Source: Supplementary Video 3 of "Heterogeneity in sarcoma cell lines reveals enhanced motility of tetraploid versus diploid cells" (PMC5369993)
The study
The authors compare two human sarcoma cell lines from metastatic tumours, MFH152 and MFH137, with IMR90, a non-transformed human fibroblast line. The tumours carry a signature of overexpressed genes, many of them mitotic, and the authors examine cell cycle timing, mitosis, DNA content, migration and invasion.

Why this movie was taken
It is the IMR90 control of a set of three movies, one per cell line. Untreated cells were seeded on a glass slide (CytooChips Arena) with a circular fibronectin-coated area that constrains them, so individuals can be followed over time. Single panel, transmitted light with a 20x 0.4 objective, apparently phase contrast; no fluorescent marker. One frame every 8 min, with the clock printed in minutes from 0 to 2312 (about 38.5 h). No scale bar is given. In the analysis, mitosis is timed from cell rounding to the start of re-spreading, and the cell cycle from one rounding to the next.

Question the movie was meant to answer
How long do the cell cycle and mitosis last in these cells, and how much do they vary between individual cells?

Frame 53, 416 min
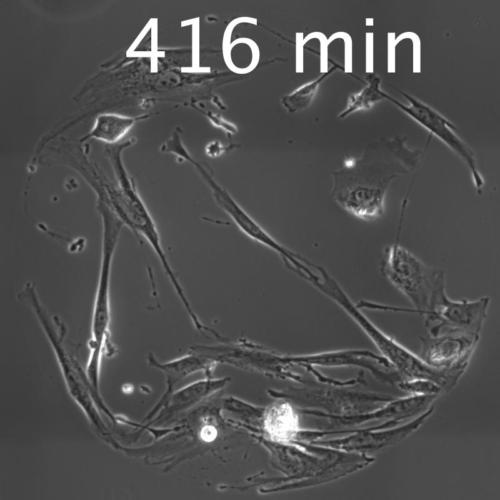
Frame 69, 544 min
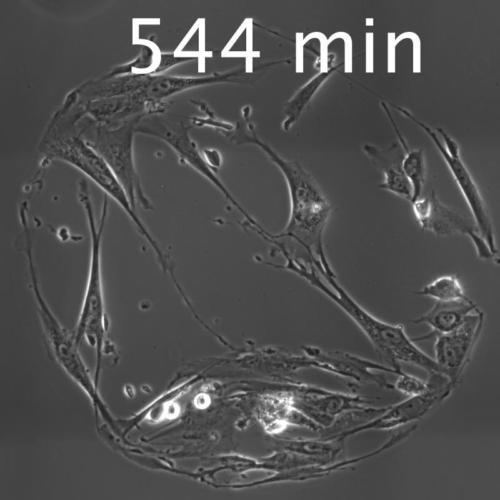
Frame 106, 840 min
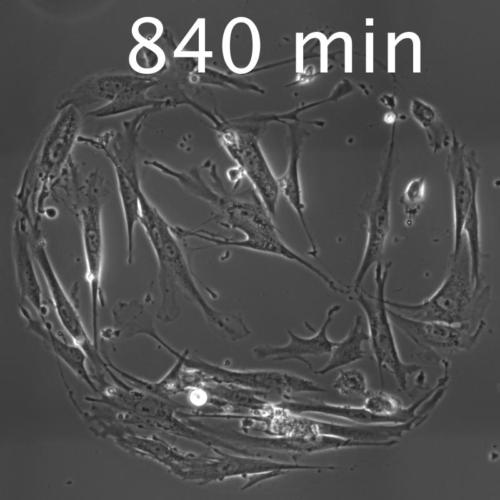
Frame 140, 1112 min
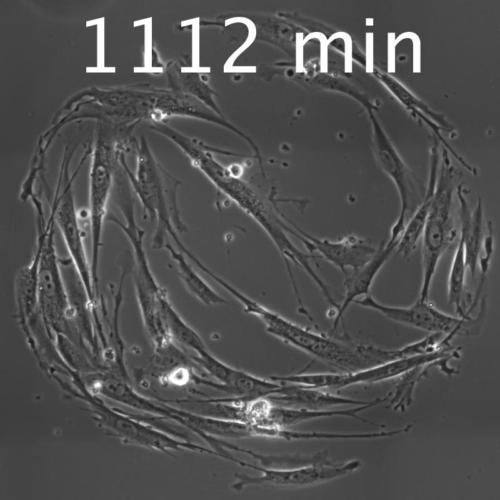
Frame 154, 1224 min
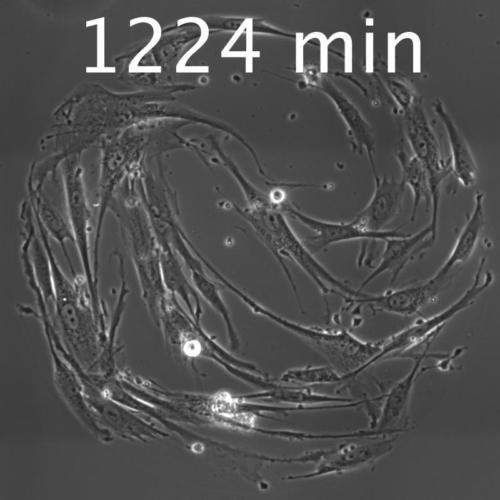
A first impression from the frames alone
The slowest mitoses all belong to the first group of divisions. The bracketed durations include about 65-80, 55-70 and two of 50-65 min in the first group. Those in the second group lie within about 16-55 min. First-group cells are recently attached and sparse, whereas second-group cells are established and crowded. Mitosis may therefore shorten as cells recover from reseeding or gain neighbours; this is a guess. Cumulative light damage would be more likely to lengthen late mitoses, so it does not explain this direction. For a study of mitotic variability, part of the spread between cells could come from time since plating. The numbers are small and the frame interval is 8 min.

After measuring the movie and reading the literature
Slow fibroblast divisions occur early and late alike
In this one control movie of normal human fibroblasts, slow divisions occur in both the first round (3 of 8 clearly visible cells) and the second (3 of 14), and the longest scored is a late one, so slow mitosis is not shown to belong to recently plated cells.

Normal IMR90 fibroblasts round up, divide and flatten again. The first reader proposed that the slowest of these divisions all fall in the first round after plating, perhaps because cells were newly attached and sparse. No second IMR90 island is supplied, so everything here rests on one.

Two rounds are real: ten scorable mitoses between about 296 and 970 minutes and sixteen between about 1650 and 2070. Slow early divisions are real too. The clearest, an isolated cell at frames 57-65, took about 60 minutes from round to first re-spreading (range 48-72).

The exclusive claim fails. A late cell beside the debris clump is round at frame 249/250, shows two lobes at 253 and re-spreads at 257-258: about 64 minutes (48-80), matching or exceeding the slowest early cell within error. In the first scoring, 4 of 10 early and 4 of 16 late divisions lasted 44 minutes or more; means were 41.6 and 35.0 minutes, p=0.10-0.18.

I then re-scored the 22 clear cells with identity, order and orientation hidden, though some cells were recognisable. The late cell again ranked first (72 minutes), ahead of the slowest early cell (64). Slow cells were 3 of 8 early and 3 of 14 late; means 40.0 and 35.4, p=0.46-0.57.

Several results lean the reader's way. The direction is early-longer in both scorings. Dropping only that late cell gave p=0.043 at first, but 0.28 masked. Rounding to furrow was 7 minutes longer early (p=0.022, uncorrected), but 5 minutes and p=0.27 masked. Power for an 8-minute shift was about 36%, so a small effect is not excluded.

The proposed causes find no support here. Two slow early cells divide about 13 hours in, inside the crowded belt, and duration does not follow local cover (rho 0.03). The four slow late cells share a filled disc at division and then a ring over spread material. I infer daughters stacked in depth, but the class was chosen after seeing durations and is untested.

The paper pools IMR90 mitoses in one column, mean 26.6 minutes, n=77; Figure 3 and Supplementary Figure 2 concern sarcoma clones. My values are longer, probably from scoring rules. Earlier work finds duration independent of entry time (PMC5077699), although adhesion geometry can shift it by minutes (PMC3688943). Ordinary variability and an incomplete late list best explain the reader's pattern.

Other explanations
1. Mitosis truly shortens with time since plating, mainly before furrowing: about 12%. For: rounding-to-furrow 26.4 vs 19.0 min, p=0.022 uncorrected. Against: 23.0 vs 17.7, p=0.27 on masked scoring of clear cells; no gradient within the early group (rho 0.07).
2. Crowding shortens mitosis: about 3%. Against: rho 0.03 with local cover (22 cells); slow M11, M12 and L11 are in crowded belts. The cover measure is crude.
3. Rounding is called earlier in sparse cells because it is easier to see: about 6%. For: the early excess lies in the onset-dependent part and shrank on masked scoring. Against: not directly tested.
4. Cumulative light damage: about 1%; it would more naturally lengthen late mitoses.
5. Repeated or spliced frames: no duplicate frames, and the clock advances 8 min per frame in the sheets viewed.

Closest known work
PMC5077699 (opened, passages), nearest: in several lines mitosis is short, near constant and uncorrelated with cell-cycle length; control cells show r=0.047 between time of mitotic entry and duration. Same: no dependence on when a cell enters. Differs: biosensors, other lines, no test of plating time or density. What is left as new: nothing established here.
PMC3688943 (opened, passages): adhesive geometry shifts HeLa timing (NEBD to anaphase 65.9 min in circular wells, 57.9 in square), with spindle misorientation and checkpoint activity. Differs: single cells in wells, fluorescent landmarks, no plating-time comparison.
PMC4949487 (not opened, abstract): focal adhesions control furrow shape and spindle tilt; a lead only.
PMC10620154 (not opened, abstract): illumination prolongs mitosis, the opposite direction.
PMC4110749 (not opened, abstract): ES cells after plating, not mitotic length.
Searches returned no report of longer first mitoses after plating in normal fibroblasts; limited to open titles and abstracts.

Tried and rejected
Automatic bright-area durations: contaminated by neighbours and debris, not used. Local cover as density proxy: no relation. Candidates at f269-290: debris, a blebbing cell, a floating ring. M13/M13b at f106-112: no evident furrow. L13: first daughter re-spreads at f256, the other stays round to about f263, which would give about 90 min if the second daughter were scored; first daughter used as for other cells. Automatic sarcoma scan: 315 and 196 tracks, mostly not mitoses. The early rounding-to-furrow difference (p=0.022) did not hold up on masked scoring (p=0.27).

